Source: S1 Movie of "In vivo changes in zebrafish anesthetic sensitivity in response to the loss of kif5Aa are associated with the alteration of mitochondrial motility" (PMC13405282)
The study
The authors compare wild-type sibling and kif5Aa knockout zebrafish larvae (5 days post fertilization). kif5Aa encodes a neuronal kinesin motor that carries mitochondria. They test larval behavior under four anesthetic or sedative drugs and track mitochondria in neurons cultured from larval brains.

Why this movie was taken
It gives an example of the axon recordings used for tracking, at baseline (the caption mentions no drug). Top strip: one axon labeled WT; the paper's WT siblings include heterozygotes. Bottom strip: one axon labeled kif5Aa KO. The labels are present in the first frame but not the last. White signal is mitochondria, labeled by a transgenic mitochondria-targeted roGFP2; black is background. Spinning disk confocal, 63x, one image every 3 s for 5 min (101 images); the file repeats frames, with about 102 distinct. No clock or scale bar is visible in the first and last frames, and which end of each axon faces the cell body is not stated.

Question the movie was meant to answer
How do mitochondria behave over time in an axon of each genotype without drug?

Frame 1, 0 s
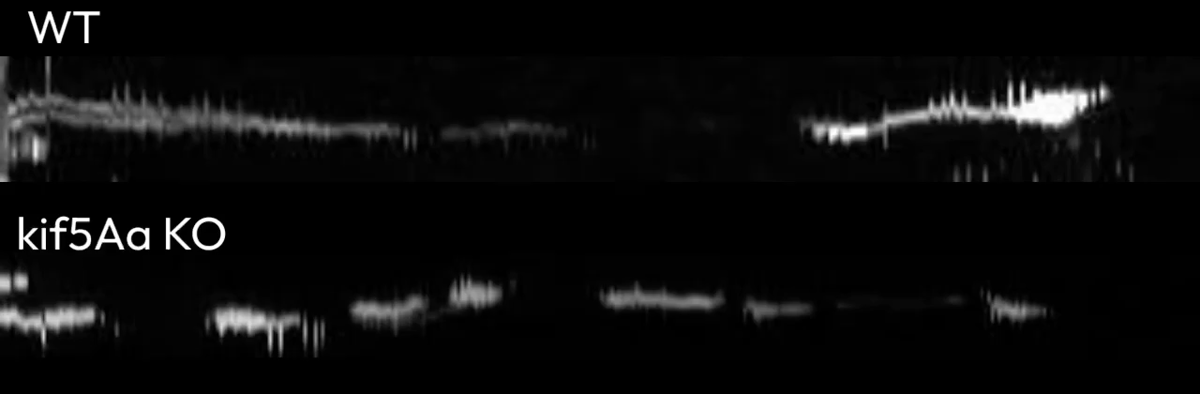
Each strip follows one axon of a neuron cultured from larval brain, and the matrix-targeted roGFP2 shows its mitochondria, which supply ATP and buffer calcium far from the cell body. From other work, axonal microtubules point their plus ends outward. Kinesin-1 motors, including KIF5A, carry mitochondria away from the soma through Miro and TRAK adaptors, while dynein brings them back. Many axonal mitochondria stay docked at any one time, so a healthy axon usually mixes stationary and moving organelles. The recording asks how that mix looks without drug, and whether it differs when kif5Aa is missing; other Kif5 motors could partly compensate.

At the start, both axons contain mitochondria, so losing kif5Aa has not emptied this one. The WT axon holds long, nearly continuous mitochondrial signal at one end, partly as parallel strands, then a sparse stretch and a very bright accumulation, probably several crowded mitochondria that cannot be resolved. The KO axon holds separate, mostly elongated mitochondria or small clusters with empty axon between them. The comb-like spikes are probably image-processing artifacts rather than mitochondrial branches. One axon per genotype cannot establish a difference in distribution, and a still frame cannot show which mitochondria are moving. With the soma's side unknown, later movement cannot be called anterograde or retrograde.

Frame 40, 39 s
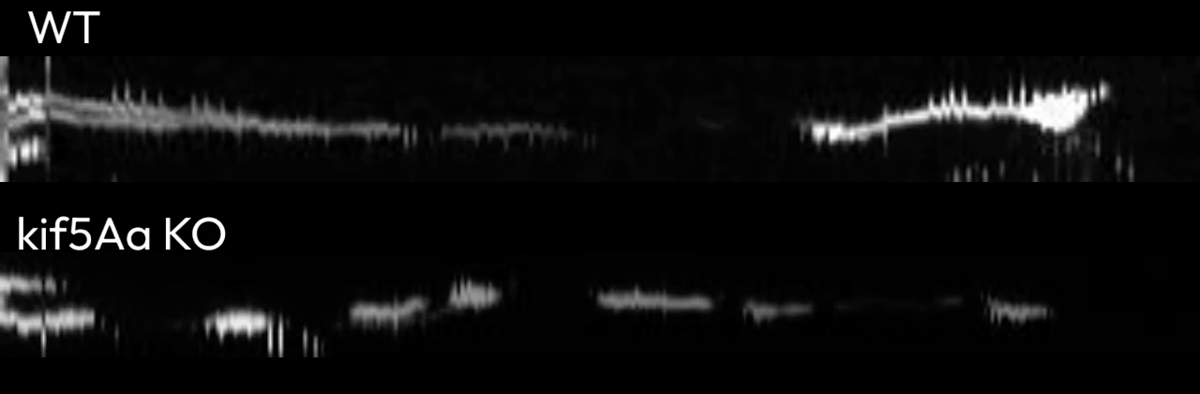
Most mitochondria in both axons stay docked over these 39 s. None can be followed crossing a gap, as a sustained motor-driven run would look. In the WT axon the long strands and the bright accumulation hold their places. At the strand end by the field edge, signal rises, most clearly after about 26 s, probably because mitochondria crowd together there, though focus or roGFP2's redox sensitivity could also brighten them.

The KO axon shows the clearer shifts. At the same end, the upper of two parallel mitochondria creeps further into view until about 30 s, by inching along or elongating. The lower one briefly compacts at 9-12 s: its inward end pulls back and brightens while the part at the field edge dims, and it is back to its earlier length by about 20 s. Matrix probably shifted along the organelle and returned, or an overlapping neighbour slid past. The next cluster inward keeps its shape until about 26 s, then shortens mainly from the side facing the axon's middle, which fits compaction or members overlapping. These changes differ between neighbours, so the axon is not simply drifting, and mitochondria without kif5Aa are not completely immobile here.

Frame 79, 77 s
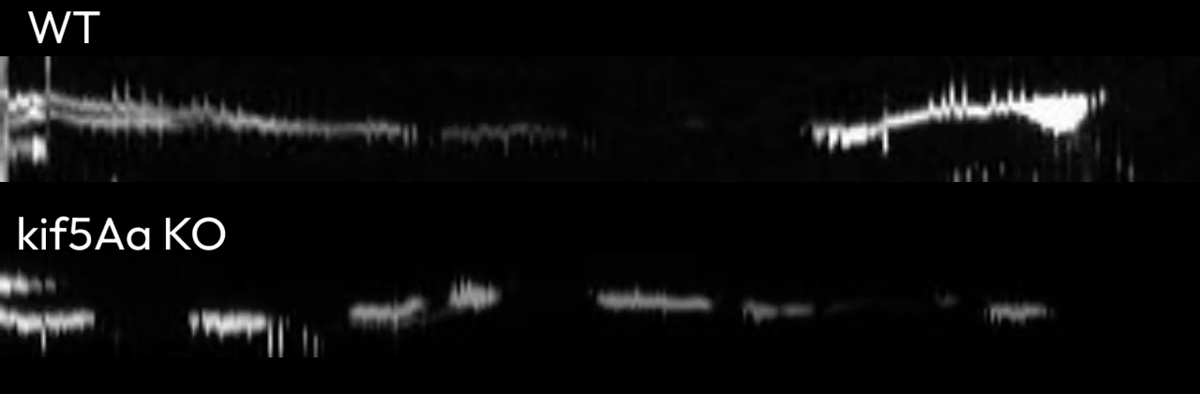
Mitochondria in both axons still mostly hold position, but several remodel or slide.

In the WT axon, the end of one of the parallel mitochondrial strands becomes distinct at about 60-70 s and moves toward the field edge, leaving a notch beside its neighbour. It keeps moving the same way through 77 s, so one mitochondrion is probably being drawn along another that stays in place; which motor pulls cannot be told without knowing the soma's side. A very dim mitochondrion in the sparse stretch seems to inch toward the long strands, far too slowly for a sustained motor run. The bright accumulation changes little, though its saturated signal hides individual organelles.

In the KO axon, the cluster that earlier shortened on its side facing the axon's middle now lengthens the other way. From about 58 s its end facing the field edge advances while the opposite end stays put. Together the two phases amount to a small net shift toward that edge, as if the rear had pulled in before the front reached out. Motor pull on one end, remodelling, or neighbours sliding apart could all do this; a faint organelle joining it is also possible. The upper edge mitochondrion has stopped creeping, so movement here is intermittent.

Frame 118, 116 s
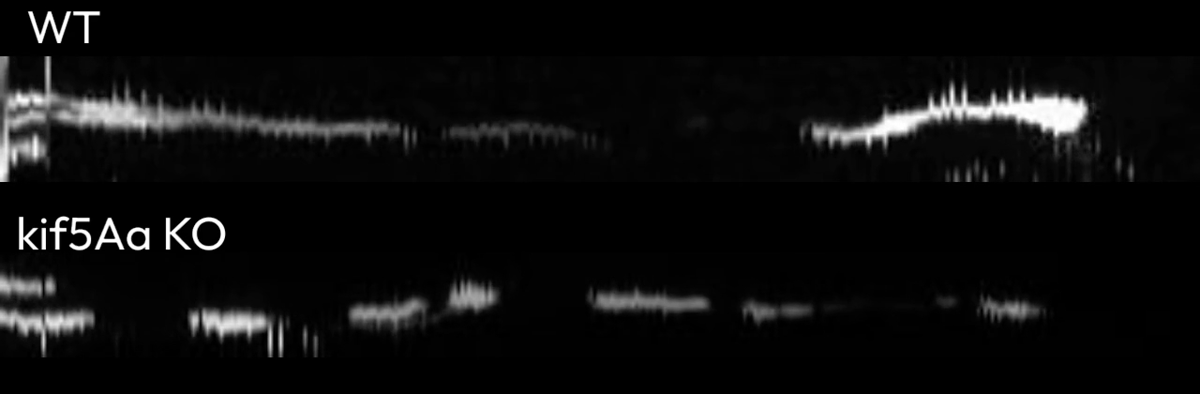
The moving strand end in the WT axon finishes a directed slide. It travels on toward the field edge until about 100 s, having covered roughly a tenth of the visible axon in 40 s, and the strands then brighten where it arrives. A mitochondrion sliding over its parallel neighbours and stacking there fits both changes, although matrix brightening could add to the second. At 102-105 s the opposite end of the strands, beside the sparse stretch, disappears and returns, a quick withdrawal and re-extension or a brief focus loss.

The WT bright accumulation creeps toward the long strands. Its far end retreats in small steps, while its near end holds until about 103 s and then advances slightly. Slow pulling on a crowded group is possible, as is bending or sliding of the axon itself. The very dim mitochondrion in the gap makes no clear further progress.

In the KO axon, the outermost mitochondrial cluster starts to inch inward, and the long mitochondrion nearer the middle shifts slightly the same way. The clusters nearer the opposite edge, including the one that had lengthened, are now quiet, so this is not uniform field drift. Dynein, remaining kinesins or axon tension could produce such displacements. No separate mitochondrion crosses a gap in either axon.

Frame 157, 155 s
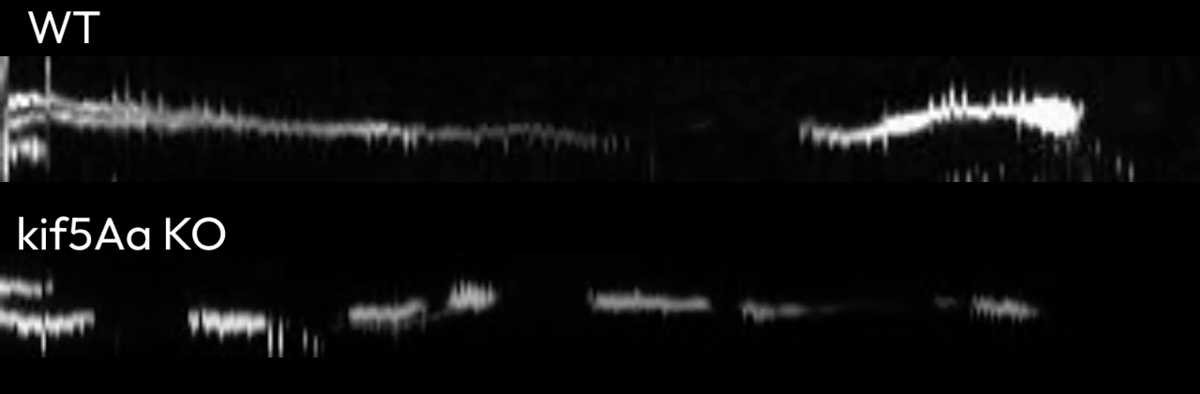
The WT axon now shows its most active remodelling so far. The elongated dim mitochondrion just beyond the long strands reaches them first: its near end closes the gap from about 132 s, while its far end draws back until about 140 s, so the organelle probably shifts as a whole rather than only stretching. Its far tip then extends quickly into the sparse stretch, passing its earlier reach by 149-155 s. Over the same seconds a brighter stretch of the strand moves up to and into the new junction. Another mitochondrion sliding along the dim one would explain that, as could matrix passing into it after fusion; motors pulling a thin tubule could carry the tip. Joined signal alone does not separate fusion from overlap. Nearer the field edge, the brightest part of the strands fades, possibly as overlapping mitochondria separate, though focus could contribute.

The smaller, very dim mitochondrion farther out in the gap stays put, and the WT bright accumulation barely moves. In the KO axon, the outermost cluster continues inching inward while most others stay docked. WT motion is now more conspicuous, but one axon each cannot assign that to Kif5Aa.

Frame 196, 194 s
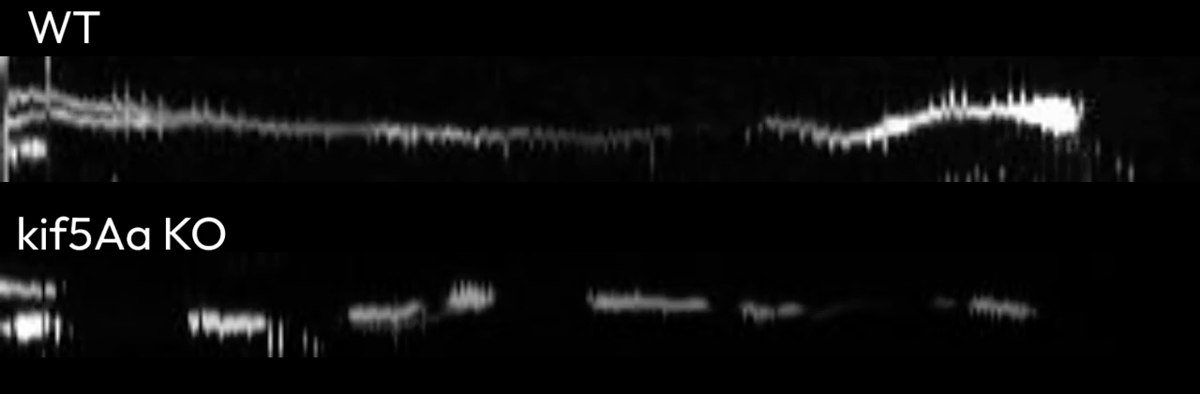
The clearest change is in the KO axon, where the lower mitochondrion at the field edge compacts. Its inward end starts pulling back clearly by about 168 s. By 187-194 s the side at the field edge has dimmed too, leaving a short, very bright body. This repeats the brief compaction it made near 10 s, but lasts far longer. Shortening together with brightening suggests the same matrix packed into less length, by contraction, folding or overlap with another mitochondrion; a redox change alone would not shorten it. The parallel mitochondrion and the next cluster stay put, so this is local and does not visibly need Kif5Aa.

In the WT axon, the strands keep advancing into the sparse stretch, with their bright part following and their tip making a further step at 190-194 s. From the other side, the bright accumulation sends out a thin extension, which lengthens by 161 s, partly withdraws, then reaches out again by 187-194 s while its far end stays anchored. The gap narrows without visibly closing. Motors probably pull tubules against anchored organelles, although focus could exaggerate the dim tips. No separate mitochondrion crosses the gap in either axon.

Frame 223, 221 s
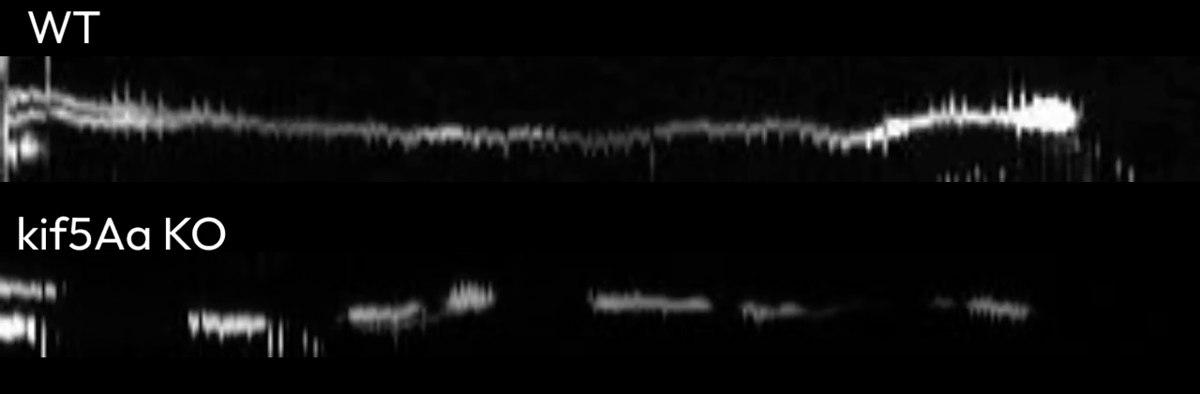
The WT axon's mitochondria bridge their last obvious gap. The thin extension from the bright accumulation stays short of the strands until about 207 s. Within the next 5 s the gap fills, and the connection persists and becomes more even through 221 s. A motor probably pulled out a thin tubule, or a mitochondrion slid into the gap, although a dim tubule entering focus could also appear this abruptly. Continuous signal does not prove fusion.

Around the same time, the accumulation separates into a compact far body and a brighter near segment, with the mitochondrial neck between them dimming by 212 s and partly recovering by 221 s. That fits material redistributing along the axon while the far end stays anchored.

In the KO axon, the compacted edge mitochondrion shifts back toward the field edge and the outermost cluster inches further inward. The other mitochondria remain docked, so slow local movement continues without Kif5Aa.

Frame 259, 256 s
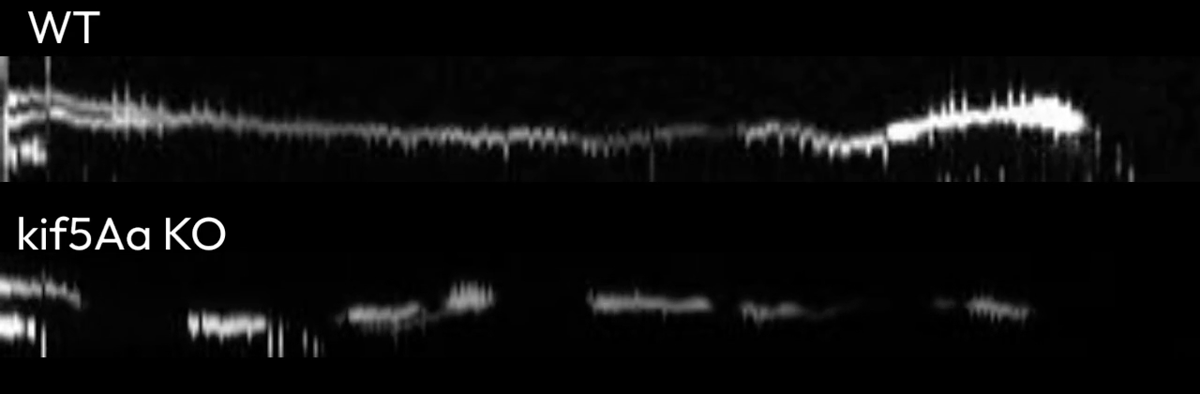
The WT axon's newly continuous mitochondrial stretch thins and flickers. Signal on the strand side of the near segment dips at 226 s, recovers by 232 s, then fades from 238 s. It breaks clearly only near 250 s, for a single image, and at 256 s a dim thread again spans most of the distance to the near segment. This weakens the case for stable fusion at the bridge: touching or overlapping tubules may be sliding past one another, although fission, stretching of a thin tubule or focus could look the same.

The WT accumulation's far body, which had seemed anchored, pushes slightly outward from about 232-238 s and stays tapered. The neck behind it also thickens, so the body and near segment look less separate. Mitochondrial material may be shifting back outward, but saturation hides which organelles move.

In the KO axon, the upper edge mitochondrion, quiet since its creep in the first 30 s, reaches inward mainly by 232 s and then creeps further, with its tip bent by 256 s. Its compacted neighbour and the other clusters stay docked, which points to local motor pull or elongation without Kif5Aa.

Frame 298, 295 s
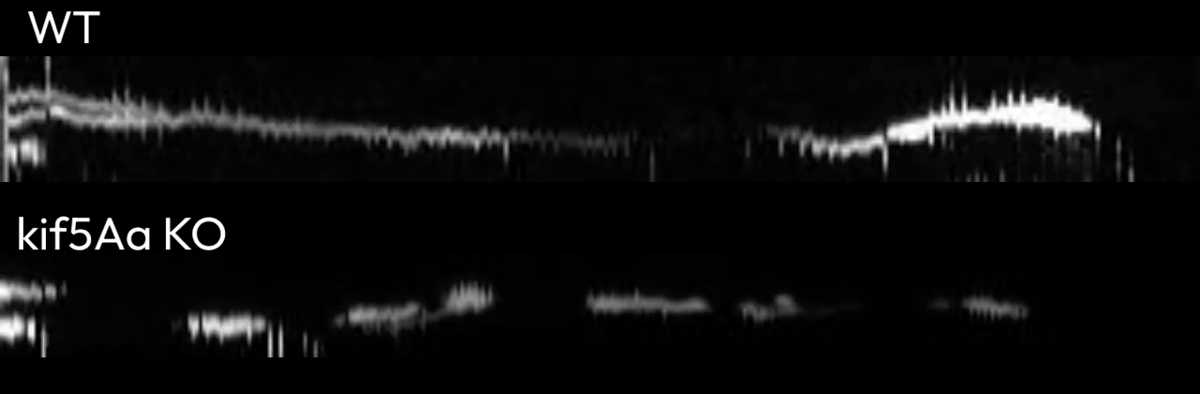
The WT axon's mitochondrial strand makes a rapid withdrawal late in the interval, among its largest shifts in the recording. Until 282 s the dim strand tip holds its advanced position while the near segment's extension pulls back and reaches out again, almost meeting it at 282 s. From about 285 s to 295 s the strand tip then retreats in steps and reopens a sparse stretch, roughly three times faster than it had advanced before the bridge formed. The brighter part of the strand shortens the same way. A tubule recoiling after losing its attachment, or a faster pull by a motor of the opposite direction, would fit; focus loss could add to the dimming. In other cells, thin tubules pulled from mitochondria can either retract or break off (PMC10998583). Stable fusion at the bridge now looks unlikely.

The WT accumulation's far body pushes outward again by about 261 s and then holds, recovering most of its earlier retreat.

In the KO axon, the upper edge mitochondrion's bent tip reaches farthest at 265-270 s, then withdraws from about 276 s. A small knob appears on the cluster beyond the long middle mitochondrion by 282-288 s and persists, perhaps a bend or a neighbour entering focus. Most mitochondria remain docked, so reversible remodelling continues without Kif5Aa; one axon each cannot test a genotype effect.

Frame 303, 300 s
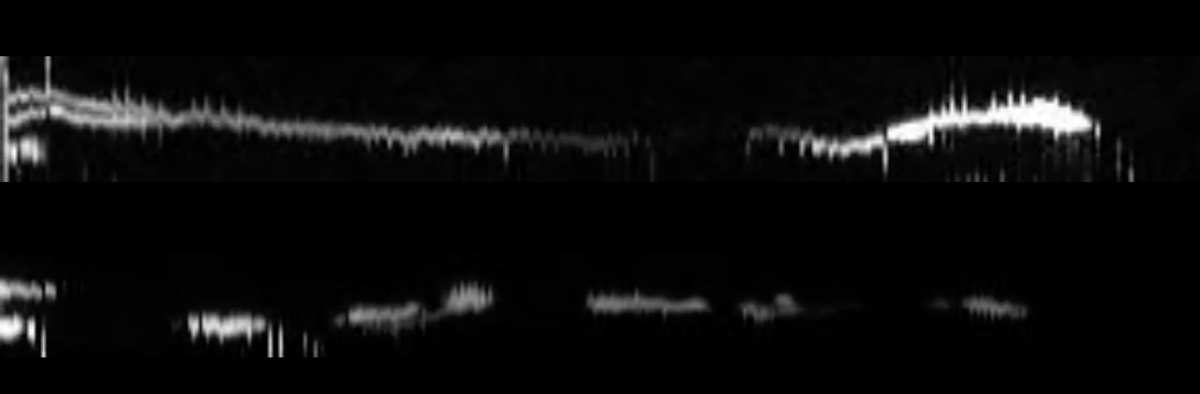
The recording closes with both axons still in slow, reversible remodelling. In the WT axon, the thin extension from the bright accumulation reaches a little further toward the strands by 298 s, while the strand tip stays withdrawn and the accumulation holds its place. One end can therefore probe while its neighbour stays back, as separately pulled tubules would, although a dim tip entering focus could look similar. In the KO axon, the upper edge mitochondrion pulls in its faint tip slightly further and the other mitochondria stay docked. The closing frame repeats the 298 s image, so it says nothing about movement after that.

Over the 5 minutes, mitochondria in both axons were mostly docked, with local extension, withdrawal and creeping. The most sustained movements were WT strand ends that slid or extended for tens of seconds; no separate mitochondrion ran across a gap. The KO axon kept smaller movements, so Kif5Aa is not required for all of them. In retinal axons of live kif5aa mutants the motile share was normal, about 15%, but runs were biased retrograde (PMC4467164), so a genotype effect may lie in direction, which these unoriented axons cannot show.

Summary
Axons rely on mitochondria for local ATP and calcium buffering. From other work, kinesin-1 carries them outward along microtubules, dynein returns them, and docking holds many in place. Here, mitochondria in both axons were mostly docked for 5 minutes, with slow, largely reversible local remodelling.

In the WT axon, one strand end slid toward the field edge until about 100 s. The strands then joined the dim mitochondrion beyond them from about 132 s and advanced for over a minute into the sparse stretch. The bright accumulation extended a thin process that bridged the remaining gap by about 212 s. That link faded from 238 s, broke briefly near 250 s, and was lost when the strand tip withdrew at 285-295 s, about three times faster than it had advanced, so stable fusion there is unlikely.

In the KO axon, one cluster shifted slightly toward the field edge by 77 s, then stopped. A mitochondrion at that edge compacted briefly at 9-12 s and lastingly by 187-194 s. Its neighbour crept inward by 30 s, reached further from about 225 s, then withdrew from about 276 s. The outermost cluster crept inward from about 80 s. Motors probably pulled on partly anchored organelles, but focus changes could contribute.

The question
The movie answers this partly. Without drug, mitochondria in both axons stayed mainly docked, and no separate mitochondrion ran across a gap. The WT axon remodelled more: its strands and accumulation were separated by a wide gap at 0 and 77 s, were closer at 194 s, were joined at 221 s, were linked by a dim thread at 256 s, and were apart again at 300 s. The KO axon changed mostly through small shifts, compaction at 194 s and a reach at 256 s that had withdrawn by 300 s. Some movement therefore persists without Kif5Aa. In retinal axons of live kif5aa mutants, the motile share was normal (about 15%) but runs were biased retrograde (PMC4467164). With one axon per genotype, unknown polarity and crowded WT signal, this movie cannot show a genotype effect on speed, direction or moving fraction.

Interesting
1. WT mitochondrial tips extend and withdraw while other parts stay put (132-300 s), and the last withdrawal is much faster than the advance. Tethered tubules may be pulled out and recoil, perhaps making brief contacts; in other cells kinesin can pull such tubules from mitochondria, and extended tubules can retract or break (PMC10998583). I am fairly confident of the shape changes, less of the cause. Z-stacks, microtubule and motor co-imaging, and photoactivation of matrix GFP would separate pulling, focus changes and fusion.

2. The KO edge mitochondrion compacts twice: at 9-12 s it recovers, but after the compaction by 194 s it remains short at 300 s. It could be contracting, folding or overlapping a neighbour. Shortening is clear within the field, though part of it may lie beyond the edge. A wider field, ratiometric roGFP2 and a membrane-potential dye would test links to redox or energetic stress.

3. WT mitochondria form long stretches, whereas KO mitochondria are mostly separate. One faint KO thread, present at 0 s, is reduced by 194 s to a short remnant beside one neighbour. Kif5Aa might influence mitochondrial length or spacing, but my confidence is low: axon identity, focus or bleaching could explain this. Blinded measurements across many axons, with Kif5Aa rescue, would test it.

